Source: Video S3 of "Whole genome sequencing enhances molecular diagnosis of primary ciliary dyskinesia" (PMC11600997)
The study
The authors sequence the genomes of eight children and young adults with a clinical diagnosis of primary ciliary dyskinesia (PCD), an inherited disorder of motile cilia, with parental samples where available. They compare each patient's variants with clinical features and ciliary tests. Motile cilia normally beat in a coordinated way to move fluid over the airway surface.

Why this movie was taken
High-speed video microscopy (HSVM) of nasal brush samples is one of the standard tests for suspected PCD, used to assess ciliary beating pattern and frequency. This file shows material from Case 3 (label HG-003 in the opening frame), a female patient with low nasal nitric oxide, chronic wet cough, bronchiectasis and shunted hydrocephalus, who had no genetic diagnosis on joining the study. It is a single greyscale transmitted-light view, with no fluorescent marker described. No healthy control is shown alongside. Frame rate, playback speed and scale are not given, and no clock or scale bar is visible in the frames supplied.

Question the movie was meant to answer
What do the cilia on this patient's airway cells look like, and how, if at all, do they move?

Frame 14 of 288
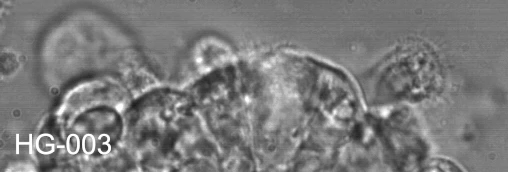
This is a clump of nasal epithelium brushed from the patient, with its apical surfaces, which would face the airway, bulging into the medium. Normally, multiciliated cells dominate such an edge: each makes many basal bodies, docks them under the apical membrane and grows a dense carpet of cilia about 6–7 µm long. Dynein arms slide the axonemal microtubules to bend each cilium, and coordinated beating moves mucus along. Ependymal cells use related cilia in the brain ventricles, so hydrocephalus alongside lung disease fits a shared motile cilia defect.

The recording tests whether cilia are present and whether they beat; a single frame can answer only the first part, and only for this focal plane. Here the epithelium looks strikingly bare. Most domed apical membranes, including the close-up cell, end in a smooth border without a ciliary brush. Sparse, fine projections sit on the crown of the central dome, and a short fringe surrounds the rounded cell at the far side; these could be scant cilia or microvilli. Too few cilia being made or docked is therefore a plausible explanation, but goblet or other non-ciliated cells, or damage and shedding from infection or brushing, could also leave bare surfaces. The rounded, swollen protrusions suggest some cell stress.

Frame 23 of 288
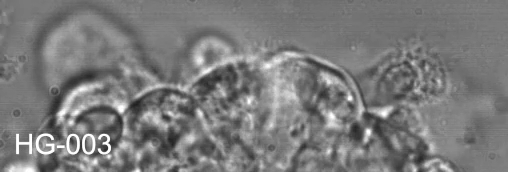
The epithelium shows no ciliary beating over this interval: the fine projections on the crown of the central dome and around the rounded outlying cell hold nearly the same positions through most of it, with no bending wave or sweeping stroke. Healthy nasal cilia typically beat at around 10 Hz or faster, but with the frame rate unknown this stretch could cover less than one cycle, so it leans toward immotile projections without proving it.

The late change affects cell borders, cytoplasmic granules and loose debris together, which fits a shift of focal plane rather than cell activity. It is still informative: at the new focus the domed membranes remain mostly smooth, making it less likely that a full ciliary carpet simply lay just out of focus. The rounded cell still carries only short, sparse projections, which could be microvilli or a few stunted cilia. Reduced ciliation remains plausible, though non-ciliated cell types and shedding are not excluded.

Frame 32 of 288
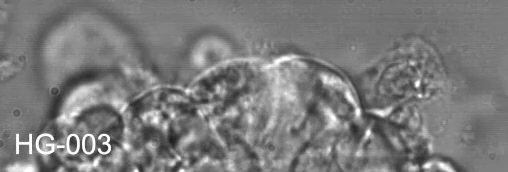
The epithelium still shows no beating. The few fine projections on the crown of the central dome come into sharper view as a short, sparse row of upright stubs, and they keep their places without bending or sweeping. Cells, granules and borders all change gradually together, so this is again mainly the focal plane moving through the tissue rather than the cells reshaping.

That optical sectioning is useful. The rounded outlying cell goes from a speckled, fringed surface to a thin, mostly smooth outline around a compartment that may be its nucleus. The speckle was therefore probably surface projections or texture seen partly end-on, and the earlier fringe does not continue all round the cell at this depth. The large dome's apical membrane also stays bare as focus changes. Sparse, motionless projections fit reduced ciliation, but microvilli would also stay still, and the interval may be too brief to exclude slow or intermittent beating.

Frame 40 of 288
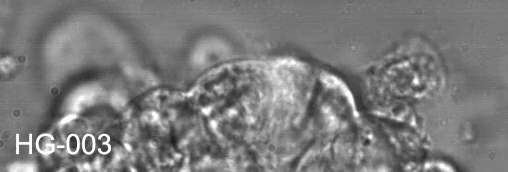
The epithelium again shows no ciliary beating, and the deeper or shallower plane now in focus reveals no hidden ciliary carpet. The stubs on the crown of the central dome fade in place without bending as the dome's thin outer edge blurs, so they leave the focal plane rather than retract. Losing them over such a small focal change suggests that they form a local tuft rather than a layer covering the dome, although defocus could hide fine cilia elsewhere.

The dome now resolves into at least two cells: a dark, oblique boundary sharpens between the paler central cell and its neighbour, whose bright outer margin carries no visible fringe. The rounded outlying cell shows coarse granules where I suggested a nucleus, so that identification is weaker; it could be a stressed epithelial cell or an inflammatory cell, which chronic airway infection would make plausible. If inflammatory, its sparse surface projections would say nothing about ciliation.

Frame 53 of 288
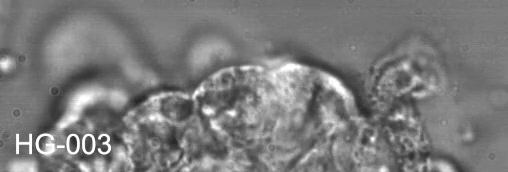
The epithelium still shows no beating, and another plane of the clump again reveals smooth apical membranes instead of a ciliary carpet. Borders and granules change together and gradually, fitting continued focusing through tissue that is itself keeping still. The central dome's outline now dips at its crown, where the granular cell's thin, bright apical margin meets its paler neighbour, so the dome contains at least one more cell boundary than the oblique one noted before. Both margins are sharp enough here that a dense brush of normal-length cilia should be visible, which strengthens the case for sparse ciliation in these cells.

A pale wisp bridges the dip at the level of the apical membranes without sweeping. The tuft seems to be a separate, fainter smear standing above it, so the wisp is more likely out-of-focus membrane of the pale cell or of a cell behind. The smaller neighbouring dome shows a smooth, rounded compartment beside its junction with the granular cell, probably a vacuole, which would suit stressed, brushed cells. The granular contents could also be secretory, so a non-ciliated cell type remains possible.

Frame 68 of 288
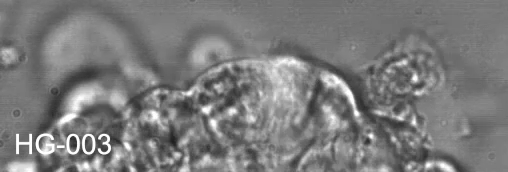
The epithelium still shows no beating. Focus first moves further away, then reverses and returns toward an earlier plane, and the crown's structures reverse with it. As it returns, the wisp over the dip settles into the pale cell's apical membrane, so it was membrane out of focus rather than the tuft. The tuft itself comes back only as faint upright streaks above that membrane at the very end. They show that it was neither shed nor retracted, but they are too blurred and too brief here to judge motion.

The dome's apical membrane now forms a nearly continuous arc over the granular and pale cells, so the dip was confined to another depth. Most of it remains bare, which still suits too few cilia, with microvilli or a non-ciliated cell type as alternatives. Fine, curved striations appear in the pale cell; they could be membrane folds, cytoskeleton or projections lying across its face, but they form no recognisable ciliary brush. The neighbour's probable vacuole leaves focus rather than visibly emptying.

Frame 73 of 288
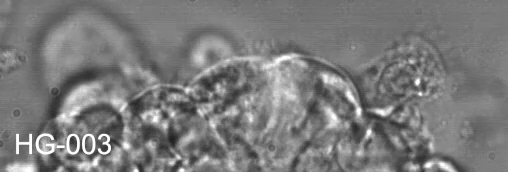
The epithelium's sparse tuft comes into focus without beating. Above the apical membranes where the granular and pale cells meet, faint streaks resolve into a short row of separate, fine, upright projections, which hold their positions from frame to frame with no bend or recovery stroke. Their wide spacing at this depth suits a few short, immotile cilia from cells that docked too few basal bodies, but long microvilli would look similar, and the bases could lie on a cell just behind. The interval is still too short to exclude slow or intermittent beating.

On the dome's far flank, a thin membrane appears outside the thick bright margin as the focus moves. That margin, which I read earlier as the neighbour's free outer edge, is therefore probably an internal boundary or a different level of the cell surface. The newly resolved outer membrane is also smooth, so bareness now holds at another depth. The crown's dip returns too, confirming that it is a junction seen only at some planes.

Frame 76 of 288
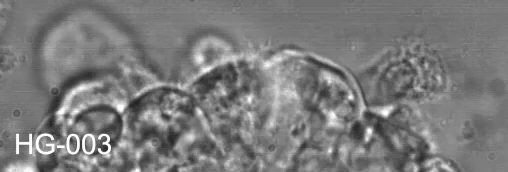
The epithelium still shows no beating. The crown's fine projections stay upright and in nearly the same places while the focal plane moves, with no bend or sweep, although three frame steps are too few to exclude a slow or intermittent stroke. They remain a local tuft: the pale cell's margin beside them is smooth, and the label-side cell's blurred border sharpens into a thinner apical edge that also lacks a fringe. This adds another cell to those without a visible ciliary brush, fitting too few cilia made or docked, though a non-ciliated identity or ciliary loss would look the same.

The rounded outlying cell regains its speckled, bristly surface as its curved internal outline fades. This reverses the earlier sequence, so its projections probably cover one face and were never lost. The returning outline makes a nucleus somewhat more plausible again, but the cell could still be epithelial or inflammatory.

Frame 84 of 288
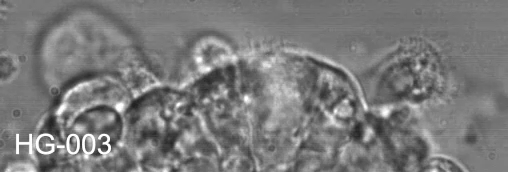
The epithelium still shows no beating, but at this depth its crown carries more projections than at the previous one. As focus settles, the tuft becomes a row of fine, short, closely spaced projections running onto the pale cell's apical membrane. Focus changes little over the final frames, so this is a fairer motion test, and the row stays upright with no bend or sweep, though slow or intermittent beating remains possible. The projections rise only about half as far above the membrane as the static, full-length cilia of another patient in this study, if the two recordings share a magnification. That suits a few stunted, immotile cilia or long microvilli better than a normal ciliary carpet.

Lateral boundaries now run down from the dome's surface, showing neighbouring epithelial cells side by side, and the dome's far flank remains bare. The rounded outlying cell bears its short fringe on its outward side, with a smoother face and a nucleus-like compartment toward the clump. That polarity makes a detached or bulging epithelial cell more likely than an inflammatory one, and its fringe also shows no stroke.

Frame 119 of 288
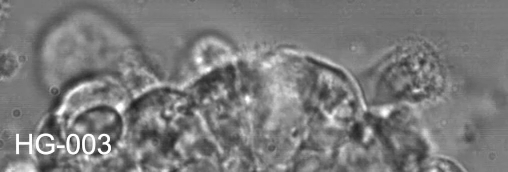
The epithelium still shows no ciliary beating, and this interval is a better test because focus holds almost constant through its middle. The crown's short projections keep the same upright arrangement there, as does the outlying cell's fringe, with no bend or sweep. Beating cilia would probably be caught at different phases across these frames, so static projections are now more likely, though very slow or rare strokes are not excluded. Microvilli would also stay still.

Focus then returns toward its earlier plane, and the outlying cell's nucleus-like compartment gives way to speckling across most of its face. Its projections therefore probably extend over that face and are seen end-on, so the one-sided polarity I described last time was partly an effect of depth, and an inflammatory cell is harder to dismiss. The label-side cell's apical margin blurs and sharpens again but stays smooth throughout, which still fits sparse ciliation, a non-ciliated cell type or ciliary loss.

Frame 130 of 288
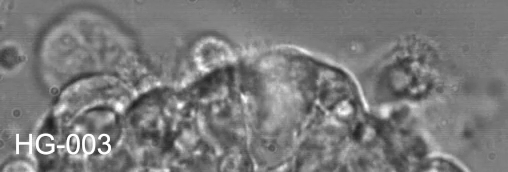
The epithelium still shows no ciliary beating. While focus is nearly steady early in the interval, the crown's short projections and the outlying cell's fringe keep their arrangement. Focus then shifts, faster at the end, and the crown's row blurs without a stroke. The pale cell's margin now looks smooth apart from projections near its junction with the granular cell, so the row I placed on its membrane covers only part of its surface or lies at another depth.

The large rounded body behind the label-side cell comes into focus with a thin, smooth outline and pale internal strands. It is probably a swollen cell or large membrane bleb, which would suit stress from disease or brushing; its bareness therefore says little about ciliogenesis. The label-side cell's margin also stays bare as it thins.

The outlying cell's pale compartment returns inside its bristly rim at this depth, making a nucleus more likely, though the cell's identity remains open.

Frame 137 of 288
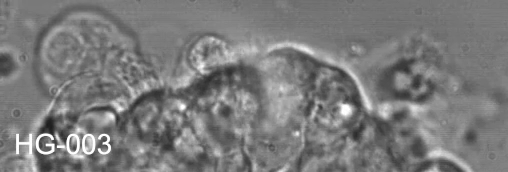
The epithelium still shows no ciliary beating. As the focal plane keeps moving, the crown's short projections soften into a haze without a stroke. The label-side cell's apical margin sharpens from a thick, dark border to a thin line and remains free of a fringe, extending its bareness to another depth.

The large rounded body behind it now shows a circular internal compartment, probably a nucleus, so a swollen cell is more likely than the membrane bleb I also proposed. Its side toward the clump carries a speckled patch that keeps its pattern as it sharpens, and faint, fine projections stand in the nearby cleft. These could be short, immotile cilia or microvilli seen partly end-on, so projections are not confined to the crown and outlying cell, although they still form patches rather than a carpet.

The outlying cell's pale compartment breaks into several patches, which could be vacuoles or nuclear lobes; a single round nucleus is less certain.

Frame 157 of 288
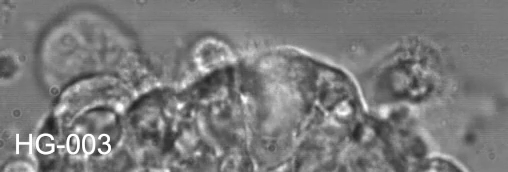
The epithelium still shows no ciliary beating. Focus moves deeper or shallower, almost holds, then quickly returns. During the hold, the cleft's speckled patch and the fine speckles newly visible across the swollen cell keep their patterns, with no shimmer from strokes. A loose particle beyond the clump is equally still, so the hold alone is only modest evidence for immotility. As focus reverses, that particle jumps sideways while the clump stays in place, so the medium was jolted by handling rather than driven by cilia.

The swollen cell's speckles could be cytoplasmic granules or short surface projections seen end-on. Its circular compartment stays faintly outlined beneath them, clears as focus reverses, then fades to pale strands, which fits a nucleus confined to one depth. A small rounded body beside the crown's tuft also becomes speckled at the deepest or shallowest plane, and the granular cell shows a round pale compartment with a dark central spot, probably its nucleus and nucleolus.

The end cell's margin thickens, thins and darkens, but carries no fringe at any of these planes. As the crown's short, upright projections and the outlying cell's bristly rim sharpen again, both remain local and neither sweeps. Patchy, motionless projections still suit sparse cilia, with microvilli, non-ciliated cells or ciliary loss as alternatives.

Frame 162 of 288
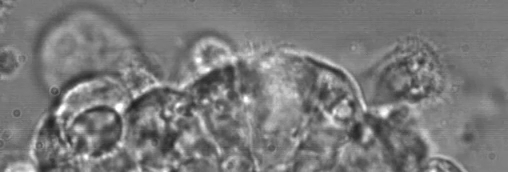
The epithelium still shows no ciliary beating as focus shifts slightly and gradually. The crown's haze resolves into short, upright projections extending from the granular cell's junction over the pale cell, whose far flank stays bare. This favours depth as the reason the row looked shorter in some earlier planes. The projections hold their arrangement as they sharpen, without a bend or sweep, but six frames are too few to exclude slow beating.

The outlying cell's pale compartment gives way to speckles while its bristles sharpen on the outward side, and its smoother face narrows toward the clump. That shape again makes an epithelial cell somewhat more likely than an inflammatory one, and the bristles could be short, immotile cilia or microvilli.

The label's removal exposes more of a rounded, dark-edged body within or beneath the end cell; it did not form now. It could be a vacuole, nucleus or rounded neighbour, so it adds little about ciliation.

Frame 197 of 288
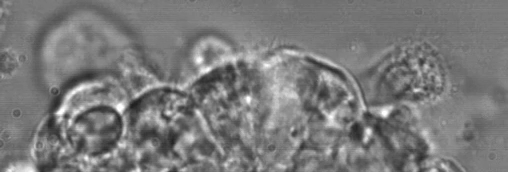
The epithelium still shows no ciliary beating, and this is the longest nearly steady view so far. Focus shifts a little early on and once more near the middle, but between those steps the cell borders and granules barely change. The crown's few fine projections and the outlying cell's fringe also keep their arrangement, with no bend, sweep or shimmer. Failure to catch any stroke across these frames makes static projections more likely, although very slow or rare beating and motionless microvilli remain possible. At the mid-interval focus step, loose material at both ends of the clump lurches briefly and then settles near its old place. The medium is therefore free to move but shows no sustained flow, as expected if no cilia drive it.

The outlying cell now shows dense, fixed speckles over its outward half, continuous with its bristly rim, while its smoother side tapers toward the clump around a curved internal outline, possibly its nucleus. This supports projections seen end-on across a polarised epithelial surface, so this cell is less sparsely covered than I first suggested. They still look short, and the neighbouring domes remain largely bare, so projection cover varies between cells.

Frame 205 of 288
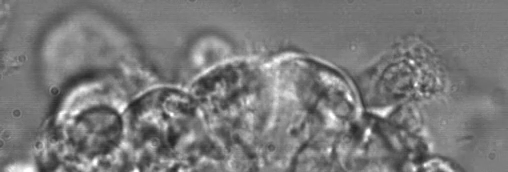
The epithelium still shows no ciliary beating as focus shifts gradually to another plane. The crown's fine projections sharpen into separate upright strands without bending, and some now stand over the granular cell's apical margin, beside its junction with the pale cell. The tuft therefore probably spans both cells, rather than running mainly over the pale one as I described earlier, although the strands could still arise from a cell just behind.

The outlying cell's dense speckling thins to reveal a rounded internal outline on its side toward the clump, while fine bristles remain around its outward rim. This suits an epithelial cell with a nucleus beneath a projection-bearing surface. The bristles show no sweep, but eight frames add only modest evidence for immotility.

The end cell's margin blurs into a thick crescent and the rounded body within it loses its crisp edge, again through focus. Neither shows a fringe, so projection cover remains patchy, with short, immotile cilia or microvilli both possible.

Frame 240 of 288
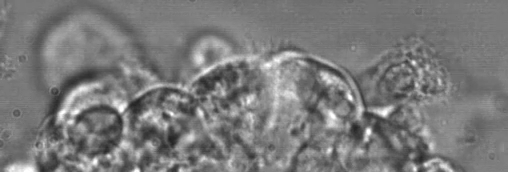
The epithelium still shows no ciliary beating, and a there-and-back change of focus gives a useful check on it. Focus moves away, nearly holds mid-interval, then returns past its starting plane. The crown's fine, upright projections come back as the same sparse tuft across the junction of the granular and pale cells, with no bend or sweep. That supports static structures, either short, immotile cilia or microvilli, although rare or very slow strokes could still be missed.

The outlying cell's bristly rim and outward speckling also soften and return, again around the rounded internal outline, so its projection-bearing face and probable nucleus are stable features at different depths. The end cell's internal body blurs, then regains its dark, rounded rim without evident swelling or emptying, and the margin above it shows no fringe at any of these planes. Cover therefore remains patchy, which suits reduced ciliation without proving its cause.

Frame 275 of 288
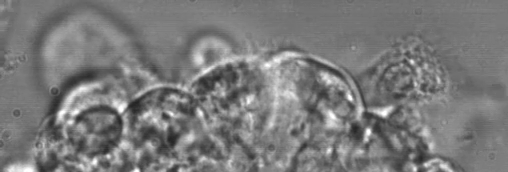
The epithelium still shows no ciliary beating, although the clump is no longer quite still. Focus barely changes, but from about a third of the way in the whole clump shakes to and fro along its length, by up to about a tenth of the projections' height and roughly every three frames. Cell borders, the end cell's internal body and the crown's projections all shift together, so this is vibration of the sample, not strokes by cilia. The outlying cell sways slightly further, which suits its loose attachment.

With that shared shift set aside, the crown's sparse, upright projections and the outlying cell's bristly rim and speckled face keep their arrangement, with no bend, sweep or shimmer. The projections are carried passively by their cells, and the end cell's body neither swells nor empties. Loose, blurred material beyond the clump jitters irregularly but ends close to where it began. The medium is disturbed without being driven in any direction, which fits an epithelium that generates no flow.

Static, patchy projections over otherwise bare apical membranes best fit few, short, immotile cilia or microvilli, as when too few basal bodies form or dock. Ciliary loss and non-ciliated cells remain possible, and this view cannot separate them.

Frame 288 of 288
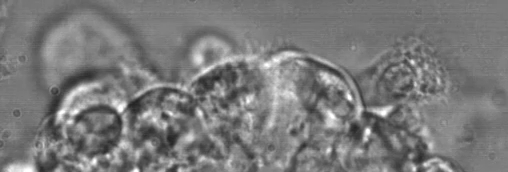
The epithelium ends the recording with no visible ciliary beating. The whole clump keeps shaking and makes one larger lurch near the start, in which the loosely attached outlying cell swings furthest before settling back. The crown's sparse, upright projections and the outlying cell's bristles ride along and regain the same arrangement, and the end cell's margin and internal body do not change. Loose, blurred material also shifts without a sustained direction, so nothing suggests that cilia are driving fluid flow.

Across the movie, the patches stayed static at every focal plane and most domed membranes stayed bare. The best reading is probably scarce, short, immotile cilia or microvilli, rather than a normal carpet that has simply stopped beating. In other patients, defects in the multiciliation programme reduce cilia number and can accompany hydrocephalus (MCIDAS, CCNO, FOXJ1; PMC8578171), though residual cilia often still beat in CCNO and FOXJ1 patients but not in MCIDAS patients (PMC4715136, PMC13720309). Variants in the ciliary tubulin TUBB4B leave few docked basal bodies and short axonemes, and half of the reported cohort had hydrocephalus (PMC7616230). MCIDAS- or TUBB4B-type defects therefore fit the stillness best. One stressed clump cannot exclude acquired ciliary loss or non-ciliated cells; basal-body staining, electron microscopy or re-differentiated culture could help separate these.

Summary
Normally, airway multiciliated cells dock many basal bodies beneath the apical membrane and grow a dense carpet of motile cilia, whose dynein-driven beating moves mucus. This patient's epithelium shows neither carpet nor beating. From frame 14, the domed cells have mostly smooth apical membranes. Sparse, fine projections stand at the crown where the granular and pale cells meet, a speckled patch lies in the cleft beside the swollen cell, and the rounded outlying cell carries a bristly rim with dense speckling. The crown's projections rise about half as far above the membrane as the static cilia of a DNAH5 patient in the companion movie, if magnification is the same.

Most changes are optical sectioning: the crown tuft blurs around frames 40–68, returns by 73–84, and repeats this later. Near-steady focus at about 90–109, 116–123, 166–197 and 237–288 reveals no bend, sweep or shimmer. From about 254 the whole clump shakes, carrying cells and projections together, with a larger lurch at 277. Loose material jitters and is jolted when focus is turned, but shows no sustained flow. No frame rate is given, so these times are frame numbers and beat frequency cannot be calculated.

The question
The movie answers this largely. The visible cells lack a normal ciliary carpet and carry only patchy, short projections, which do not visibly move. Once shared shifts are removed, the crown row resembles itself between frames (correlation 0.94–0.97) as closely as static DNAH5 cilia do (0.94–0.98), and more than visibly moving DNAH11 cilia (0.85–0.90). The static DNAH5 epithelium keeps long, dense cilia, so immobility alone does not explain this bareness. The authors' video legend calls it ciliary agenesis.

Scarce, short, immotile cilia or microvilli fit best, probably from impaired multiciliogenesis or axoneme growth. Another study lists a patient with the same label, HG-003, and shunted hydrocephalus as having ciliary agenesis with a TUBB4B variant; TUBB4B patients' cells had few docked basal bodies and short axonemes (PMC7616230). The movie itself cannot show the gene. Ciliary loss or non-ciliated cells remain possible here, and unknown timing, missing scale, one clump and no healthy control prevent exclusion of rare or slow beating.

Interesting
1. Projection cover differs between cells: the outlying cell is densely speckled and bristly, while neighbouring domes are largely bare (frames 197, 288). Ciliogenesis might fail unevenly, or the cell types may differ. The difference is fairly certain, its cause is not. Staining for acetylated tubulin, centrin, FOXJ1 and villin, plus electron microscopy, could separate cilia from microvilli and identify the cells.

2. The end cell contains a rounded, dark-edged body, and a large pale cell with a probable nucleus bulges behind it (137, 197). A vacuole, nucleus or engulfed neighbour could explain the body; swelling could reflect disease or brushing. My confidence is low. Membrane and nuclear dyes with viability staining, in fresh and re-differentiated cells, would test this.

3. The central dome pairs a granular cell, with a probable nucleus at 137–154, with a pale one (68, 119). Granules might indicate secretory cells, perhaps reflecting chronic inflammation or altered cell fate. This is speculative; MUC5AC staining or single-cell RNA sequencing could test it.

